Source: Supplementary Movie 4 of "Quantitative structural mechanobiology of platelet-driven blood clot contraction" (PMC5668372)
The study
The authors make clots from human platelet-rich plasma of healthy volunteers, start clotting with calcium and thrombin, and use time-lapse confocal z-stacks and rheometry to study how platelets act on fibrin fibers while a clot contracts. Filopodia are the thin protrusions that platelets extend.

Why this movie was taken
It gives a high-magnification view of an individual platelet filopodium, to complement wider views of platelets among fibrin fibers. Platelets are loaded with calcein green, AM, a dye that fills the cell (green). In the study fibrin is labelled with Alexa Fluor 594 fibrinogen (red), but no red is seen in the first and last frames, so fibers cannot be followed there. Single panel, 12 frames; no inhibitor is mentioned for this movie. The paper says zoomed filopodium images were interpolated from confocal data, so smooth or blurry edges may partly reflect enlargement. No clock or scale bar is visible; frame interval and scale are not given.

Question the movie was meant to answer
How do the shape, length and position of a single platelet filopodium change over time in a clot?

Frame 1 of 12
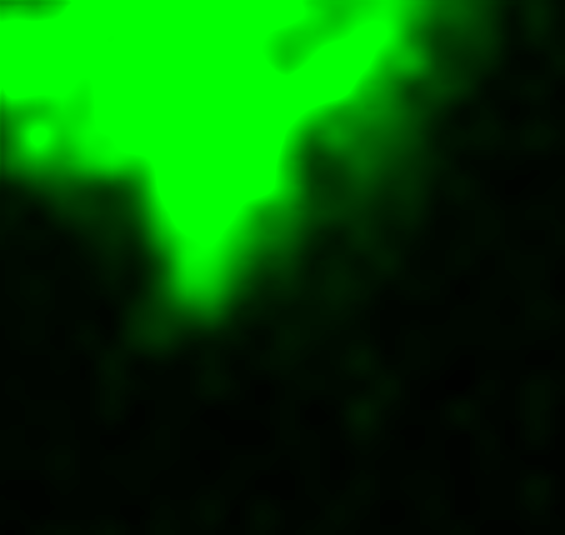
An activated platelet, or possibly a small cluster of them, has put out a filopodium into the surrounding clot. From other work, thrombin acts through PAR receptors to raise platelet calcium and drive actin assembly, which pushes out filopodia, and it also activates integrin αIIbβ3 on their surface, which grips fibrin. Non-muscle myosin IIA then pulls on the actin linked to those integrins (PMC8394358), so a filopodium can act as a tether that reels in, bends and shortens fibers, compacting the clot. The movie tests how one such protrusion changes in length, shape and position, which would show whether it is a static anchor or an active one.

At the start, the platelet has already left its resting disc shape: a broad-based protrusion tapers from the cell body to a narrow tip, consistent with a thinning volume of cytoplasm. On one side of it the body carries a small flank lobe holding a bright bead of calcein. On the other side the body's edge is fringed by a dim, ragged margin, perhaps thin cytoplasm or cell surface lying out of focus, so the cell is probably active on both flanks. Esterases trap calcein only behind an intact membrane, so the strong signal suggests a viable platelet, though saturation hides structure in the body. Fibrin is not visible, so whether the tip is attached to a fiber, and whether it is growing or pulling, remains open.

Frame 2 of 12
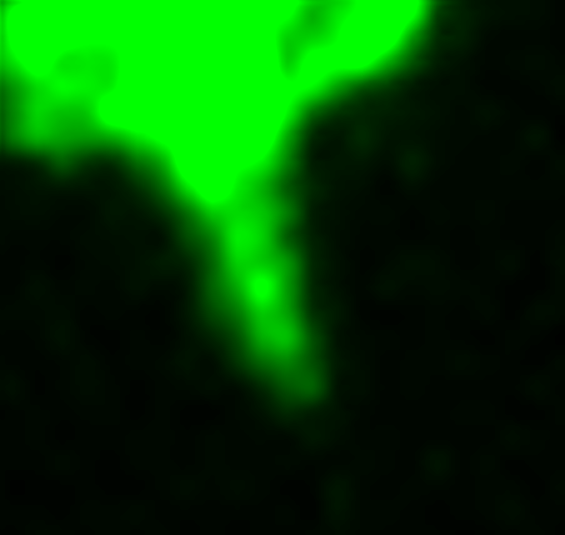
The platelet has lengthened and thinned its filopodium: the stubby wedge is now a slender shaft reaching nearly twice as far beyond the flank lobe, with its tip swung away from that lobe. The tip has advanced while the body and both flanks have drawn back together by about a third as much, so part of the gain is the body moving away from the tip. Actin assembly at the tip probably drives the advance, and cortical myosin may narrow the base. A filopodium pulled out by a moving fiber, or one tilting into the imaged plane, could look similar.

The calcein is uneven along the shaft, with a bright swelling partway down, suggesting a local pocket of cytoplasm, perhaps squeezed there by contraction or held at an adhesion. The dim, ragged fringe on the flank opposite the lobe has gone and the body's edge there is now smooth, so thin cytoplasm has probably been withdrawn or has left the focal plane. The displaced tip argues against a fixed anchor over this interval, but not against attachment to a fiber that itself moves.

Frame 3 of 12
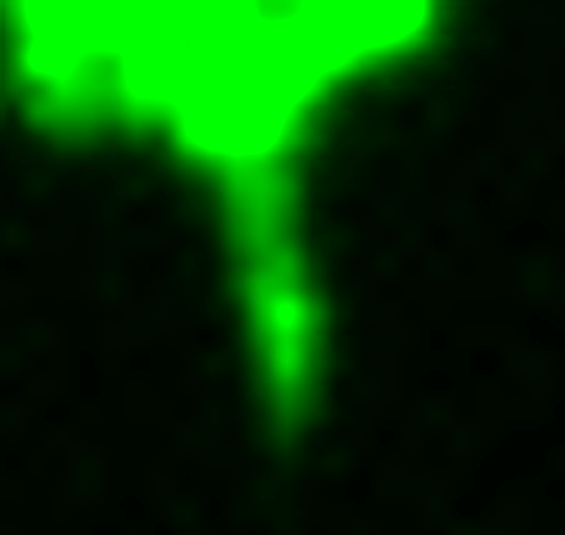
The platelet is still lengthening its filopodium, and the added length lies between the cell body and the bright swelling. The tip has reached farther out while the root has retreated, but both flanks of the body have drawn back by nearly as much as the root, so a large part of the gain comes from the whole body moving away from the distal shaft. The stretch between body and swelling is longer and dimmer. It has probably been stretched, or has thinned as cytoplasm drained into the body, although a slight tilt out of focus would also dim it.

The swelling, if it is the same one, has moved outward along with the distal shaft, keeping about the same distance from the tip. Outward movement makes an adhesion fixed in space less likely and fits better with a pocket of cytoplasm or an organelle carried by the shaft, or an attachment on a moving fiber. The shaft has also straightened, its tip swinging slightly back toward the flank lobe. Straightening as the body withdraws would fit tension between a gripped tip and the body, but actin-driven growth and pivoting could look the same, and the tip's advance shows it is not held still.

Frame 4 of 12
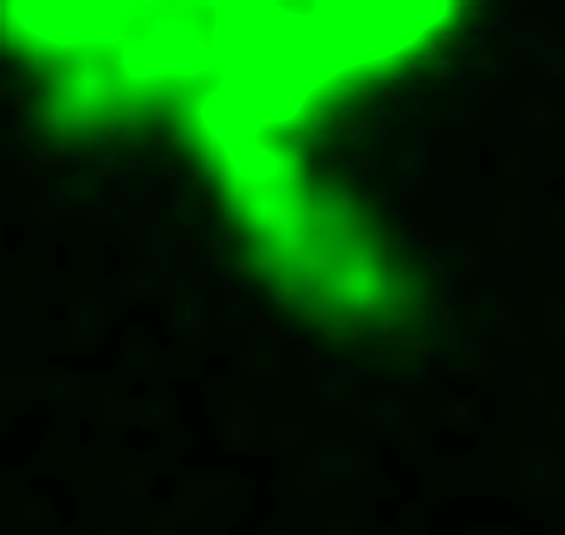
The platelet has switched from extending its filopodium to swinging and partly retracting it. The shaft has pivoted sharply away from the small dim lobe on the body's flank, and its tip now ends closer to the cell. If the bright swelling is the same one, it has swept sideways at about the same distance from the body, so most of the shortening lies beyond it. Tilting out of focus could also hide some of that length.

Bright calcein now fills a narrower root and the near shaft, so cytoplasm has probably flowed back into the stretch that had looked drained. The distal part is broad and dim, with a faint strand beside the main shaft. That could be a fold or kink, a second thin protrusion, or blur from movement during the scan.

Myosin-driven pulling or actin disassembly at the tip could shorten it. The large swing suggests the tip has lost its grip or follows a moving fiber, and weakens the earlier reading of a straight shaft under steady tension.

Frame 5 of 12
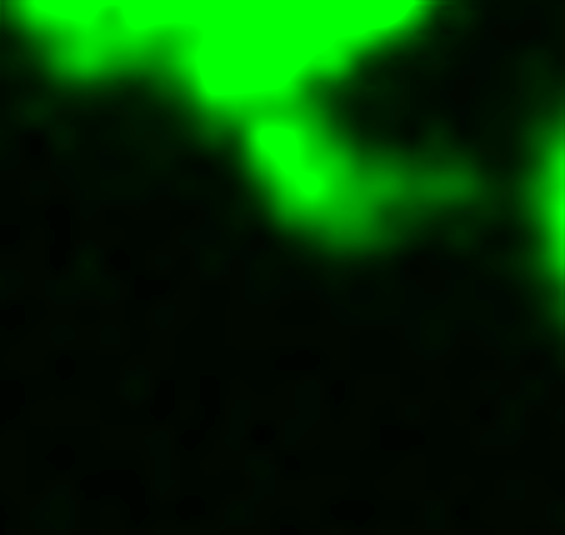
The platelet has bent its filopodium sharply rather than clearly shortened it. The bright part of the shaft now ends nearer the body, at a blunt elbow, but the body and flank lobe have moved the same way by more than half as much, so much of that withdrawal is shared with the cell. Calcein fills a compact pocket in the near shaft, beyond a dimmer neck, so cytoplasm has probably been packed there. The distal swelling is no longer distinct and may have merged into this pocket or spread along the bend.

From the elbow, a faint, thin process turns sharply aside. If it is the old tip, kinked over, the bent filopodium is about as long as the straight one was in the previous frame; if it is a new branch, perhaps from the strand seen earlier, the main shaft did shorten. A second calcein-loaded object, probably another platelet, has appeared at the field's edge, and the process points at it across a gap that holds only faint signal, so contact is possible but not shown. Clot contraction could be bringing the cells together along shared fibrin, but drift or a focus change could also reveal the neighbour. The bend suggests a sideways pull on the process, or simply that the shaft is slack and buckling.

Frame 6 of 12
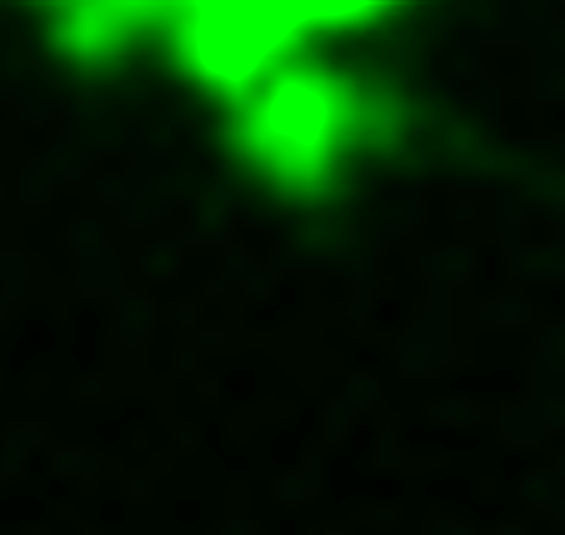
The platelet has drawn its filopodium into a rounded, calcein-filled knob close to the cell body. The body and flank lobe have retreated the same way, so some of the movement is shared, but the knob's blunt end has drawn back nearly twice as far, indicating further shortening. A dim cleft now partly separates knob from body, with a weaker bridge of signal along one side. Myosin-driven contraction could be packing cytoplasm beyond a narrowed neck, though a shaft folding back or tilting along the viewing axis would also look short and round.

The sideways process has faded to a stub, but a thin strand continues from it. It is faint, yet it stands above background along its whole length and runs to the edge of the field, toward where the neighbouring object lay one frame earlier. Because calcein fills it, the strand is probably a very thin stretch of cytoplasm rather than a bare fiber. It may be a tether drawn out as the knob withdrew, still held at its far end, but what holds it is outside the view.

The neighbouring object itself has left the view, so the two cells are not seen to come together; drift, a focus change or real separation could each explain its loss.

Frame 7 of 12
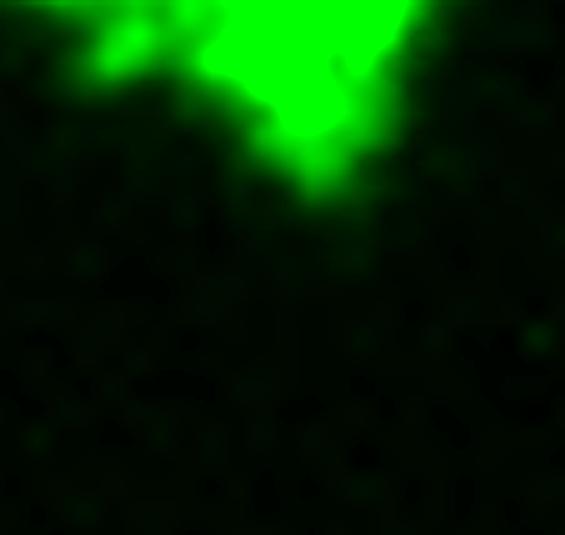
The platelet has absorbed the filopodium's knob into a broad, blunt wedge continuous with the cell body. Calcein now fills the cleft that had partly separated them, leaving only a small dim notch, so the narrowed neck was temporary and there is no sign that the knob was pinching off. Cytoplasm could have flowed forward into the neck as the cortex relaxed, or the shaft could have folded against the body; a change of focal depth could also merge them.

The wedge's tip has barely moved, while the flank lobe and body have shifted outward and sideways. The remaining protrusion is therefore shorter mainly because the body has advanced on it, unlike the earlier withdrawal of the tip. Myosin-driven pulling against a held tip would do this, but so would cell spreading or drift with the surrounding clot.

The sideways stub now forms only a dim shoulder on the wedge, and its faint strand is no longer detectable, so my suggestion of a stretched tether gains no support.

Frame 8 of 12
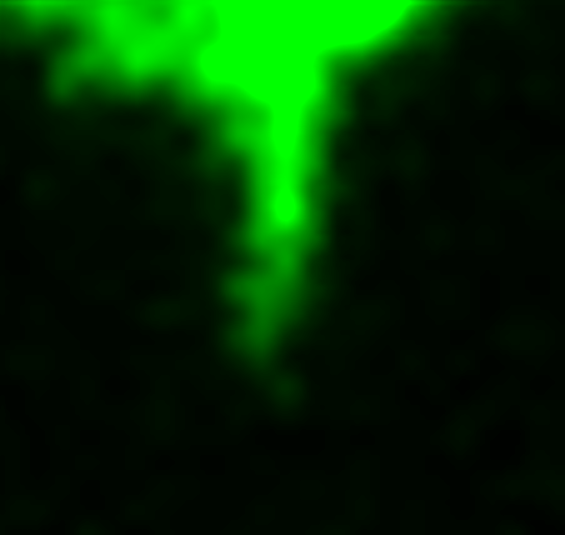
The platelet has a long filopodium again: within one interval the blunt wedge has been replaced by a slender shaft reaching more than twice as far from the body. Its root has narrowed as the body edge on the side away from the flank lobe withdrew, so cytoplasm from the wedge has probably moved into the shaft. Rapid actin assembly could drive this, but a folded or tilted shaft swinging back into the imaged plane would also restore the length at once. My statement that the body had absorbed the filopodium was therefore too firm, and some of the earlier shortening may have been folding or tilting.

Calcein again forms a compact swelling partway along, with a dim, wavy distal stretch and a faint spot beyond it. The waviness suggests that the distal part is slack rather than pulled taut, though movement during the scan could mimic this. The flank lobe has also broadened and put out a short prong, so the cell is remodelling at more than one site.

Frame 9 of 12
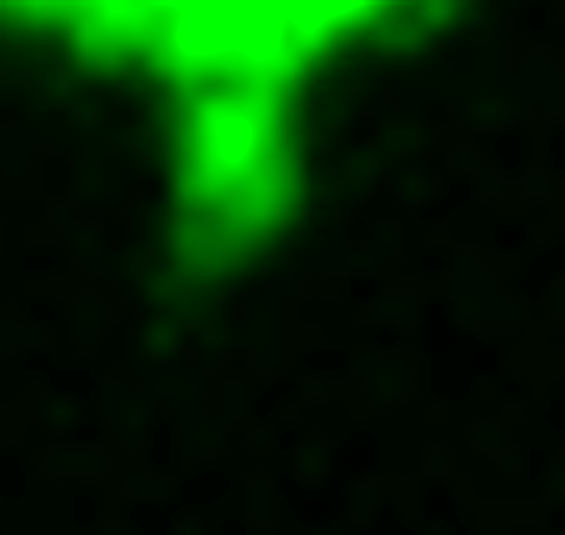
The platelet is shortening and thickening its filopodium again, only one interval after the long shaft appeared. The body edge and flank lobe have drawn back together, so some of the movement is shared, but the dim end of the shaft has retreated about three times as far as its root. Calcein now fills a larger swelling nearer the body, beyond a dim notch bridged by signal on both sides, much like the cleft seen when the knob formed. Myosin-driven contraction could be packing cytoplasm into less length, although a shaft folding or tilting along the viewing axis would also look short and wide.

The whole protrusion has shifted toward the flank-lobe side, and the faint spot beyond its end has moved the same way. If it is the same spot, a thin tip may persist there and is not fixed in place; a very dim tail leads toward it from the shaft, but stray specks almost as bright occur elsewhere. The flank prong is gone and a small dim lobe has appeared on the body's opposite side, so the cell probably keeps redistributing its protrusions. The repeated lengthening and shortening argues against steady one-way reeling.

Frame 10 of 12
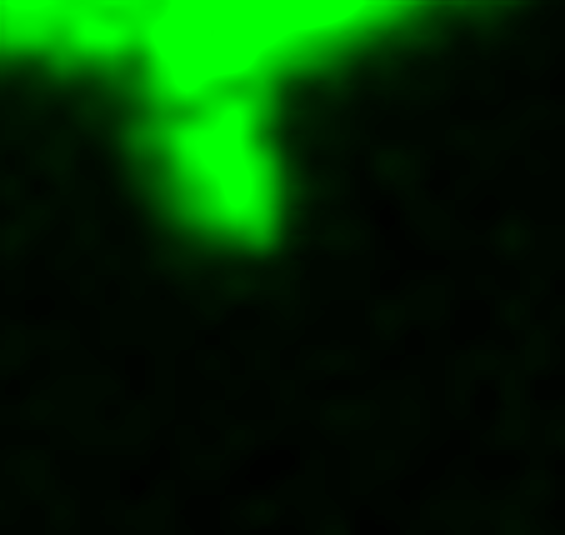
The platelet has consolidated its filopodium into a shorter, fuller, calcein-filled wedge. The dim distal stretch is gone, yet the bright swelling has lengthened and its outer end lies farther from the body than before. Cytoplasm has therefore probably spread within the remaining shaft while the thin end was withdrawn, rather than everything being drawn toward the body. A distal part that tilted out of focus would look much the same.

The wedge now ends in a point turned away from the flank lobe, while its root has shifted toward that lobe, so the protrusion has pivoted as well as shortened. The faint spot beyond the old tip is no longer detectable, so the idea of a persisting thin tip gains no support.

A dim cleft again lies between swelling and body, now slanting across most of the neck, but signal still bridges it. Its recurrence suggests a repeatedly narrowing neck or a fold, not pinching off. The small lobe on the body's opposite side has smoothed away, so it was short-lived.

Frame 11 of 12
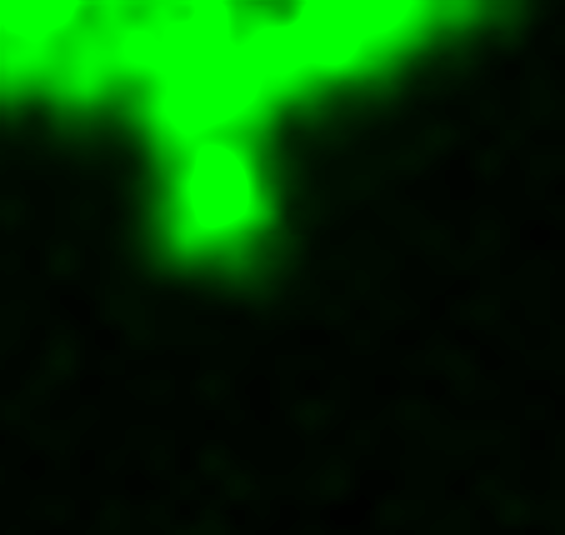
The platelet body has moved out along its filopodium again, while the protrusion's outer end has advanced much less. The body and flank lobe have shifted together by a similar amount, so the exposed filopodium is modestly shorter mainly because its base has approached its end, much as when the broad wedge formed earlier. Myosin-driven traction toward a partly held tip would do this, but so would drift of the cell with the clot plus some retraction.

Calcein has condensed into a compact, oval swelling, and the pointed end has become blunt, with a dim fringe and a new corner on the flank-lobe side. Cytoplasm has probably been repacked as the shaft shortened, though tilting could round it too. The cleft is shallower and well bridged, which further argues against pinching off.

The newly exposed part of the body contains dim pockets, which may be calcein-poor compartments or gaps between tightly packed platelets, so a small cluster remains possible.

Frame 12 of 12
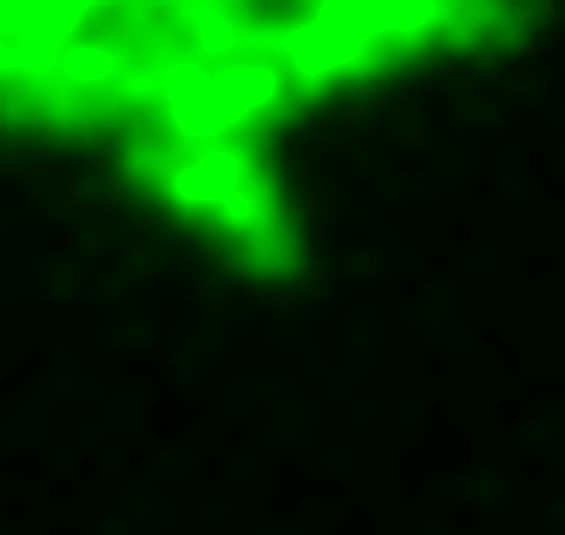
The platelet has reshaped and swung its filopodium rather than clearly lengthening or shortening it. The blunt shaft is now a broad-based wedge whose dim tip points away from the flank-lobe side, while its outer reach is almost unchanged. That tip has probably grown from the far side of the dim fringe seen there before, as the corner on the flank-lobe side withdrew. Calcein has spread from the oval swelling into an irregular, two-part patch and a dim shoulder at the root on the flank-lobe side, so cytoplasm is probably being redistributed. Local actin assembly with cortical contraction could do this, as could a sideways pull or rotation through the focal plane.

The body has advanced slightly on the shoulder side, and its interior now shows more dim pockets and a groove, which keeps a small cluster possible.

Over the whole movie, the protrusion repeatedly extends, shortens and pivots, ending with about the same reach beyond the flank as at the start. It is therefore neither a rigid anchor nor a steadily shortening tether. With no fibrin visible, the movie cannot show whether these changes moved a fiber.

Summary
A thrombin-activated platelet, or possibly a small cluster, repeatedly reshapes one calcein-filled protrusion. From other work, actin reorganization forms filopodia, integrin αIIbβ3 grips fibrin, and myosin IIA pulls on that link to compact the clot (PMC8394358). Filopodia are thought to pull fibers hand over hand (PMC10449797). The movie shows only the cytoplasm, so these roles are inferred.

No frame interval is given, so times are frame numbers. The cell starts with a broad wedge (1), which becomes a longer, thinner shaft as the tip advances and the body draws back (2–3). The shaft swings away from the small flank lobe and shortens (4), bends sharply, with a sideways process at about unchanged total length (5), draws into a rounded knob (6) and merges into a blunt wedge (7). A long shaft returns within one interval (8), shortens and shifts toward the flank-lobe side (9), then becomes a fuller wedge (10) and a blunt stub (11). In frame 12 the tip points away from the flank lobe, with a dim shoulder on the lobe's side. The body also moves throughout, so much tip displacement is shared with the cell. Folding, tilting or focus could explain part of the rest.

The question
Partly answered. Measured beyond the flank, the filopodium's reach changes in two cycles: it roughly doubles in frames 1–3, falls to less than half by 7, more than doubles in 8 and falls to about half of that by 12, ending close to where it began. Bending accounts for part of the first fall, in 5. Its shape alternates between slender shaft, knob and wedge, with calcein gathering in local swellings. Its position also changes: the shaft points away from the flank lobe in 4, has shifted toward the lobe's side in 9 and points away again in 12. It is therefore neither a fixed anchor nor a steadily shortening tether. True length, speed and force cannot be obtained without scale, timing and depth, and without visible fibrin the movie cannot show whether the tip gripped or moved a fiber.

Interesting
1. The flank lobe, probably the same one, moves with the filopodium tip between frames 1 and 7, by nearly the same distance and direction. Much of the tip's net displacement may therefore be whole-cell motion or drift, despite large excursions in between. Moderate confidence; track tip, body and embedded beads in three dimensions.

2. Calcein repeatedly collects in a swelling beyond a dim, bridged neck (5, 6, 9–11). This could be cytoplasm packed by local contraction, an organelle-excluding fold, or overlap in depth; the neck is near the limit of what the enlarged images resolve. Moderate confidence in the pattern, low in the cause; image a membrane dye with labelled actin and myosin, with and without blebbistatin.

3. The long shaft reappears within one interval (7–8), its distal part wavy in 8. This could mean rapid regrowth of a slack, poorly anchored process, or unfolding of an existing one. Low confidence; use faster volumetric imaging with visible fibrin, and compare actin inhibition with αIIbβ3 blockade.

4. A thin calcein-filled strand runs from the knob to the field's edge in 6, toward where a neighbouring object lay in 5, and is gone in 7. It could be a tether to that cell or to a fiber, later released, or a process crossing the focal plane. Good confidence in the strand, low in its role; image a wider field with fibrin.

